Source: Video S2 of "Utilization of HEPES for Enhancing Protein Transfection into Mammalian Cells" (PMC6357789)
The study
The authors mix proteins, antibodies or peptides with a pure solution of the buffering agent HEPES, add the mixture to cultured mammalian cells, and test whether and how the protein gets into the cells.

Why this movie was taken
To follow the labelled antibody over time in living, unfixed cells. The cells are 786-O (human renal adenocarcinoma), chosen for their relatively large size. Alexa Fluor 488-conjugated anti-mouse IgG (green) was mixed with 30 mM HEPES for 15 min, then added to cells in Opti-MEM; imaging followed after about 24 h of incubation (if Video S2) and washing. Green reports only the antibody; no membrane, nuclear or endosome marker is shown. Single panel, confocal microscope. Images were taken every 10 s; recordings in this set lasted up to 30 min. No clock or scale bar is printed. White arrows were added by the authors to mark antibody puncta they follow.

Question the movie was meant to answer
How do the antibody puncta, especially those marked by arrows, behave over time in live cells?

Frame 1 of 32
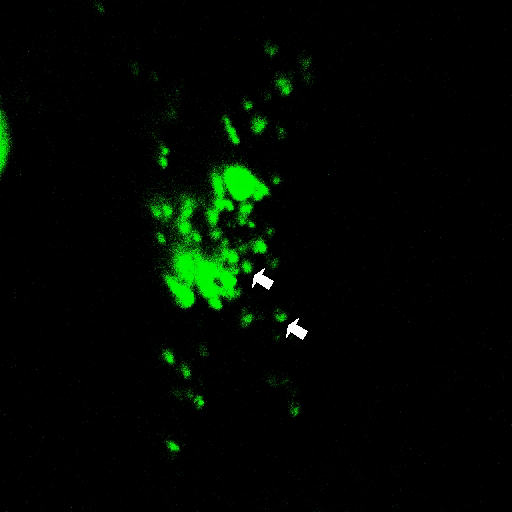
A 786-O kidney cancer cell has, after about a day with HEPES-treated antibody, gathered the IgG into many separate bodies, but without a membrane marker the frame cannot prove that each one is inside the cell. IgG, at about 150 kDa, does not normally cross the plasma membrane. In other cells, such cargo is taken up by endocytosis, and endosomes carry it along microtubules, fuse with one another and mature toward lysosomes, which collect near the nucleus. Antibody reaches the cytosol only if it escapes through the vesicle membrane.

The layout fits that route: large, intensely loaded masses crowd together, probably merged or tightly packed late endosomes and lysosomes, while smaller, dimmer puncta scatter outward along what is probably an elongated cell. Antibody aggregates stuck to the surface could account for some of the masses. The space between puncta looks dark, but the display clips weak signal to black, so only a strong release of antibody into the cytosol would show here; a low, even level would be invisible.

The arrows mark one small punctum beside the lower mass and another farther out. The recording tests their fate: motor-driven travel would suggest vesicles, fusion would suggest endosomal maturation, and sudden loss could mean rupture and release, or simply drift out of focus or bleaching.

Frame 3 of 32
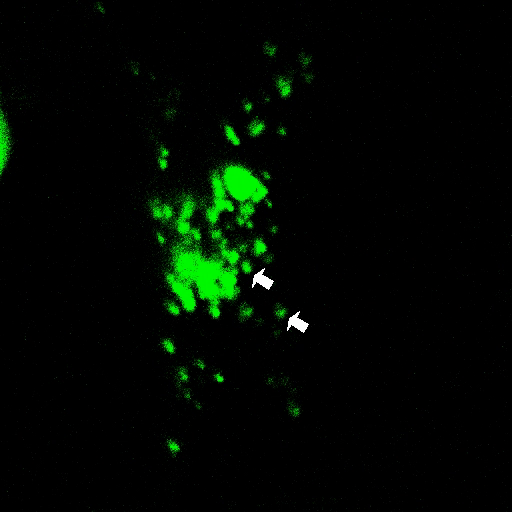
The cell begins to draw a small antibody body out of the lower mass: a blunt bump on the mass's outer edge lengthens over about 20 s into a bead joined by a slightly dimmer neck. That shape fits an endosome or lysosome budding off a carrier, pulled by kinesin or pinched by fission proteins, although a separate vesicle sliding out from behind the mass could look similar. Beside it, another small body becomes distinct from an elongated one.

The cell also moves several bodies independently, which favours cargo in intracellular vesicles over antibody fixed to the surface. The outer arrowed punctum and its nearest neighbour both step toward the centre in the first 10 s and then hold still, while a third, farther around the mass, keeps moving inward. A fainter punctum moves away and the farthest one barely moves, so stage drift cannot explain it. Dynein and kinesin probably pull vesicles inward and outward along microtubules; the paired step could also reflect local cytoplasm flow or contraction. Farther out, a bright punctum either jumped sideways or came into focus from another plane.

The inner arrowed punctum stays put, perhaps tethered or between motor runs. Neither arrowed punctum has fused or been lost.

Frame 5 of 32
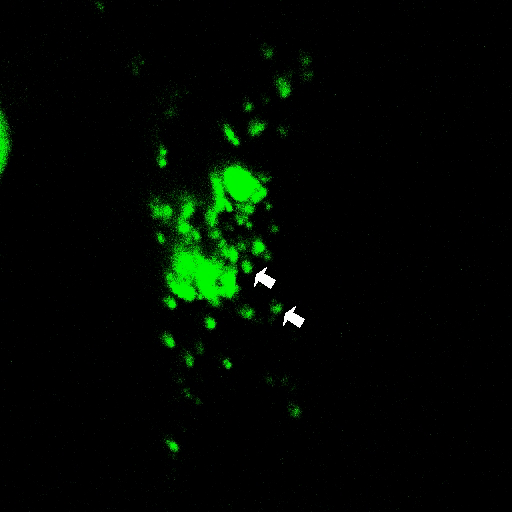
The cell completes the separation of the small body from the lower mass, in a sequence that looks like membrane fission. Over the first 10 s the body edges outward while its neck dims, and in the second 10 s the neck is gone, leaving a compact body outside and a short stub on the mass. A tubule drawn out, probably by kinesin, and then cut would do this; two touching vesicles pulling apart would not so readily leave a stub, but without a membrane marker they are not excluded.

Its neighbours farther out move the opposite way, toward the mass; one bright punctum makes most of its advance in the first 10 s and then nearly stops. The outer arrowed punctum barely moves at first, then steps inward. This two-way traffic weakens uniform cytoplasmic flow or contraction as the sole cause, and such stop-and-go movement is typical of endosomes switching between motor runs and pauses, probably kinesin outward and dynein inward.

Beside the departing body, the elongated body shortens and draws closer into the mass, though merging cannot be told from crowding or tilting. The inner arrowed punctum remains nearly still, and neither arrowed punctum shows fusion or release.

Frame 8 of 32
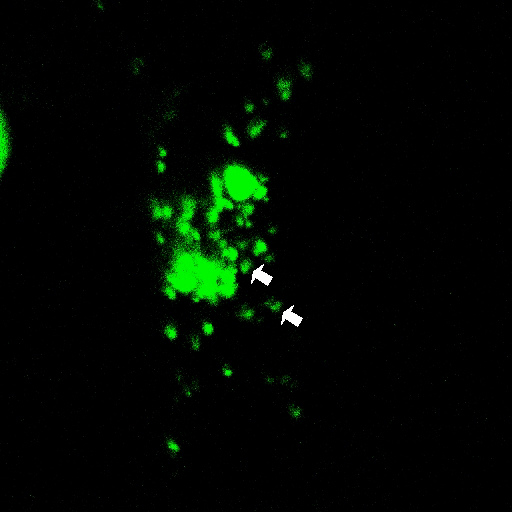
The cell now brings antibody bodies together as well as moving them: two faint puncta below the lower mass approach each other, merge into one elongated streak within the first 10 s and shorten into a single body by the end. Endosome fusion would do this, but so would close docking or overlap in depth. The final body carries only about two thirds of the antibody signal of the starting pair, so part of it has probably left the focal plane and the meeting cannot be read as two loads added together.

Traffic still runs both ways. One punctum creeps steadily inward, while another reaches the edge of the mass mainly in the last 20 s. The body that earlier left the mass continues outward, then stalls, and a small bright punctum farther out waits 10 s before stepping outward. This fits motor runs separated by pauses. Above, a touching pair separates. The mass closes a gap around its lower lobe, through tighter packing or merging.

The outer arrowed punctum drifts slightly inward, dimmer and broader, perhaps tilting, deforming or defocusing. The inner one remains nearly still. No diffuse cytosolic signal accompanies the dimming, so antibody release is not shown.

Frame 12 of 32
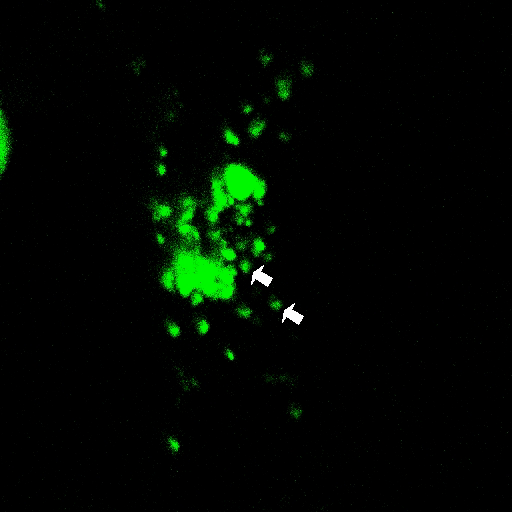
The cell brings two antibody bodies together just below the lower mass: the bright one that earlier pinched off from the mass, and a fainter partner coming from farther out. The fainter one does most of the travelling, moving inward for about 30 s, and the bright one steps in and then back to meet it. They touch by 30 s, and at the end one body with a faint halo carries about the signal of both. Fusion, close docking or overlap in depth would each fit, since all three would add up the same way.

A small bright body farther out makes most of its inward run between about 10 and 20 s, then halts, as expected for a dynein-driven run followed by a pause or tethering. Around the lower mass, one small body shifts along the rim while another becomes distinct at the underside, and the remaining internal gap fills in. Small bodies beside the upper mass pack tightly against it. These changes suggest active rearrangement of crowded compartments, though merging is unproven.

The outer arrowed punctum is compact again and almost stationary, so its earlier broadening probably reflected tilt, shape or focus rather than antibody loss. The inner one still barely moves, and the cytosol stays dark.

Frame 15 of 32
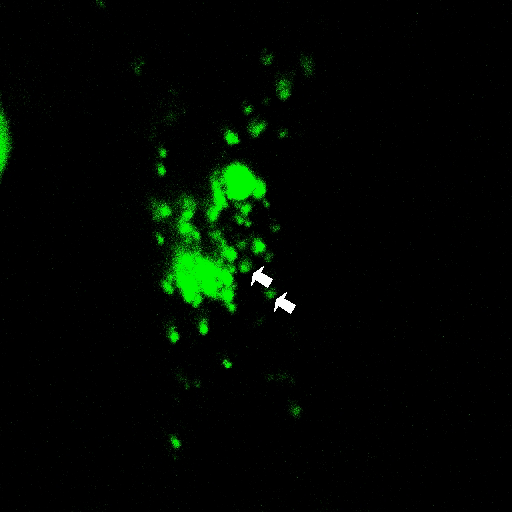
The cell is now carrying the outer arrowed punctum inward, in clear steps every 10 s, after its near-standstill. Its neighbour also runs inward but on a different heading, about 45 degrees away, reaching the lower corner of the lower mass by about 20 s and then staying in contact. Dynein pulling each vesicle along its own microtubule would explain the diverging paths better than shared local flow. Docking of this kind could precede fusion with a late endosome or lysosome, but the body still shows as a separate bump.

Farther out, the small bright body that had run inward and halted jumps outward within the first 10 s, then stalls and creeps slightly back. Such a reversal suggests one vesicle using both kinesin and dynein, and argues against diffusion alone or bulk flow. Below the mass, the body formed by the recent meeting keeps a faint cap on the side facing the mass, so its dim partner may still be a separate compartment.

The lower mass loosens along its outer side, where separate lobes reappear, so part of its earlier gap-filling was probably packing rather than irreversible merging. The inner arrowed punctum remains still, perhaps tethered. The outer one dims for about 20 s as it travels and recovers by the end, which fits a change of focus rather than release.

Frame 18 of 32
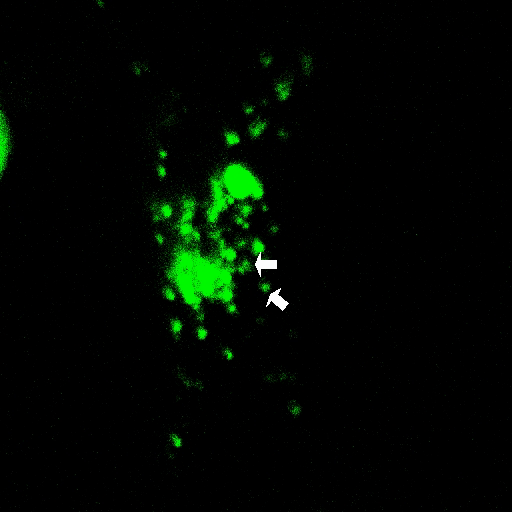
The cell pulls apart the pair that had come together below the lower mass. The body stretches toward the mass for about 20 s, then parts into a compact body farther out and a faint fragment on the mass side. The compact body keeps about two thirds of the antibody signal, and the missing third is roughly what the faint partner had brought. The partner probably docked, slid past and moved on toward the mass; a fused compartment that then formed a tubule and split would look the same, so the earlier meeting was not a lasting fusion.

The outer arrowed punctum keeps stepping inward every 10 s at a slow pace and ends compact and a little brighter. Dynein pulling against drag or opposing kinesin would explain such slow travel. The inner arrowed punctum stays in place but becomes fainter and ragged by the last 10 s; deformation, defocus or leakage are all possible, and no cytosolic haze marks a release.

A neighbour below the mass moves inward meanwhile, and the small bright body that had reversed outward now gains speed inward. The upper mass draws its side lobe closer, so the notch between them becomes shallower without disappearing, which fits two compartments pressed together; the saturated signal hides any boundary between them.

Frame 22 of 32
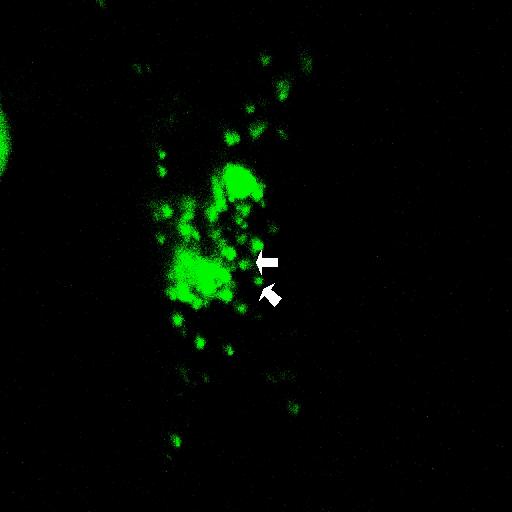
The cell keeps hauling the outer arrowed punctum inward by small steps, slowing in the last 10 s, so it now lies closer to the inner arrowed one without touching it. Dynein against drag or opposing kinesin still fits. The inner punctum becomes compact again in place, so its ragged dimming was not lasting antibody loss; tethering remains likely.

The neighbour that had docked at the lower mass detaches and moves away for about 30 s before halting, so that contact was reversible rather than fusion. Below the mass, the body left by the earlier split travels outward while its neighbours move inward, again pointing to separately driven vesicles. The faint fragment behind it is no longer separate, so it has probably reached the mass or gone out of focus.

The lower mass reshapes its underside, closing up with a small body beside it. A tiny punctum touches the upper mass's side lobe within about 20 s and is already pulling away at the end, while the notch beside that lobe deepens again. Brief contact and tight packing fit better than fusion.

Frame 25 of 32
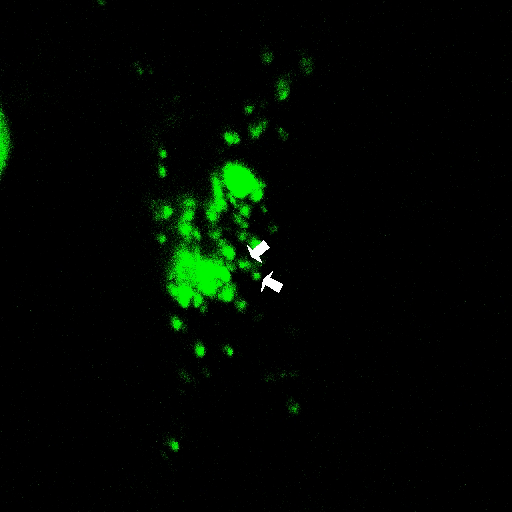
The cell brings the outer arrowed punctum close to the inner one, but the two do not fuse. The outer body steps inward for about 20 s, faster than before, almost touching its stationary partner, then gives back roughly the whole of its last step in the final 10 s, leaving two distinct puncta. The inner body stretches a little toward it, which might reflect brief tethering, deformation or a dim vesicle between them. A failed tether, a stalled dynein run or opposing kinesin would explain the retreat, and no cytosolic haze suggests release.

Below the lower mass, one body moves steadily outward while its neighbour beyond stays almost still and another, nearer the arrows, creeps inward and slows, so transport remains vesicle by vesicle. The mass's underside opens into separate lobes, with a small body newly distinct at its rim, so its recent closing was at least partly packing. The tiny punctum that had reached the upper mass's side lobe separates again, and the lobe stands out more clearly. These contacts are reversible, favouring docking or crowding over completed fusion.

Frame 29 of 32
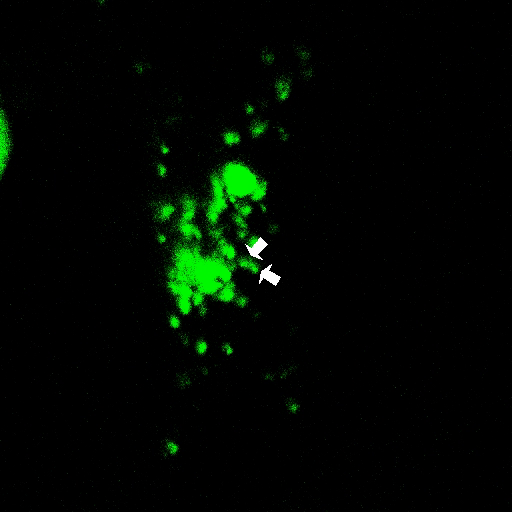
The cell brings its two arrowed antibody bodies into contact, probably as vesicles docking and perhaps starting to fuse. After its retreat, the outer one resumes stepping inward over about 30 s, meets its nearly stationary partner, then almost stops. For the last 10 s they form one two-lobed body, and the gap between them fills with signal further than at their earlier near-contact, which came apart. In other cells, fusion with lysosomes needs the HOPS tethering complex, which works with SNARE proteins (PMC4510706), so a pause in contact is expected before membranes merge. However, two blurred vesicles pressed together would look the same. No diffuse cytosolic signal marks release.

Below the lower mass, a faint punctum leaves the flank of a bright body and creeps outward, by fission or by separation of a vesicle that was merely alongside. Its brighter neighbour steps inward, then partly back in the last 10 s, as opposing motors would allow. A dark gap opens within the mass while its lowest lobe narrows, which again favours crowded, shifting compartments over one fused body.

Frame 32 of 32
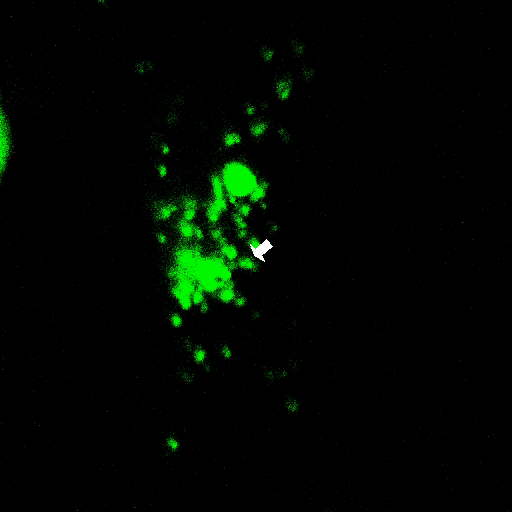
The cell brings the two arrowed antibody bodies into one elongated compartment or tightly joined pair, possibly a slow endosome fusion. They hold as a two-lobed pair at first; then, mainly in the last 20 s, the lobes draw together and the dip between them all but vanishes, until one short oval remains near the inner body's place, and the authors keep only one arrow. The oval carries about the summed signal of both bodies, so antibody was kept, not lost. Fusion and rounding up under membrane tension would do this, but docking or overlap in depth would also conserve signal, and the shape is still longer than wide. In mouse visceral endoderm, fusion of late endosomes with lysosomes through a narrow pore takes 90-250 s (PMC11498936), so an unfinished merger here is plausible.

No cytosolic haze appears, though weak diffuse antibody would not show in this display. Meanwhile, one bright body below the lower mass moves outward, its neighbour drifts slightly outward, and the farthest punctum creeps inward, so two-way motor transport continues. The lower mass narrows the gap above its lowest lobe again, probably by tighter packing. Over about five minutes, the movie supports motile vesicular cargo, but it neither identifies the compartments nor shows endosomal escape.

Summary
A 786-O cell, probably about a day after receiving HEPES-mixed IgG, holds the antibody in many separate bodies, most likely endosomes and lysosomes. Two large, heavily loaded masses sit among smaller puncta. Throughout the 310 s, puncta move independently in both directions, with pauses and reversals, as expected if dynein and kinesin haul vesicles along microtubules.

The outer arrowed punctum steps inward in bouts, nearly stationary around 60–110 s and then inward step by step from about 110 s. It almost touches the inner arrowed punctum at about 230 s, gives back nearly its whole last step by 240 s, touches it by about 270–280 s and forms one short oval with it by 310 s. The inner one barely moves, as if tethered.

Elsewhere, a small body is drawn out of the lower mass on a thinning neck and separates by 40 s, leaving a stub. It then meets a fainter partner by about 100–110 s, and the two part again by 170 s. Another punctum docks at the lower mass around 130–140 s and leaves by 210 s. The lower mass keeps opening and closing gaps, while the upper one changes little. No diffuse cytosolic antibody signal appears.

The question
The antibody puncta behave like vesicle cargo: they travel, pause, reverse, meet and separate. The arrowed pair converges (frames 1, 8, 15 and 24), retreats (frame 25), touches (frames 28–29) and ends as one body (frame 32). One unmarked body leaves the lower mass in what looks like fission (frames 1–5).

The movie answers the question partly. Movement and convergence are clear. Fusion is possible for the arrowed pair but not proven: the final body keeps the summed signal, as docking or overlap in depth would also do, it is still elongated, and the movie stops within about 40 s of contact. Without membrane, endosome or microtubule markers, compartments and motors are inferred. Escape into the cytosol is not seen, but the display clips weak signal to black, so a low, even level of free antibody cannot be excluded.

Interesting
1. One partner travels while the other waits. The inner punctum could be anchored to a membrane contact site or to the actin cortex, or be a larger, mature endosome. I am confident of the asymmetry, not the cause. Rab5, Rab7 and LAMP1 markers with labelled microtubules, then nocodazole or dynein inhibition, would test it.

2. Many contacts are reversible; the pair below the lower mass stayed together for about a minute and then came apart, with the larger body keeping about two thirds of the signal. In other cells, late endosomes and lysosomes exchange cargo by transient "kissing" as well as full fusion, and tubules from the hybrid organelles retract or break off (PMC5026700). Failed tethering or simple crowding could also explain it. I am fairly sure that contacts reverse, and unsure whether cargo passes. Two antibody batches with different dyes, faster three-dimensional imaging and HOPS knockdown would tell.

3. The upper mass stays nearly fixed while the lower one keeps rearranging. The upper mass could be a swollen lysosome, or an antibody aggregate that may even sit outside the cell. Confidence is low because its signal is saturated. Lower exposure, a membrane-impermeant quencher, LAMP1 and a galectin-3 damage reporter would separate these possibilities.

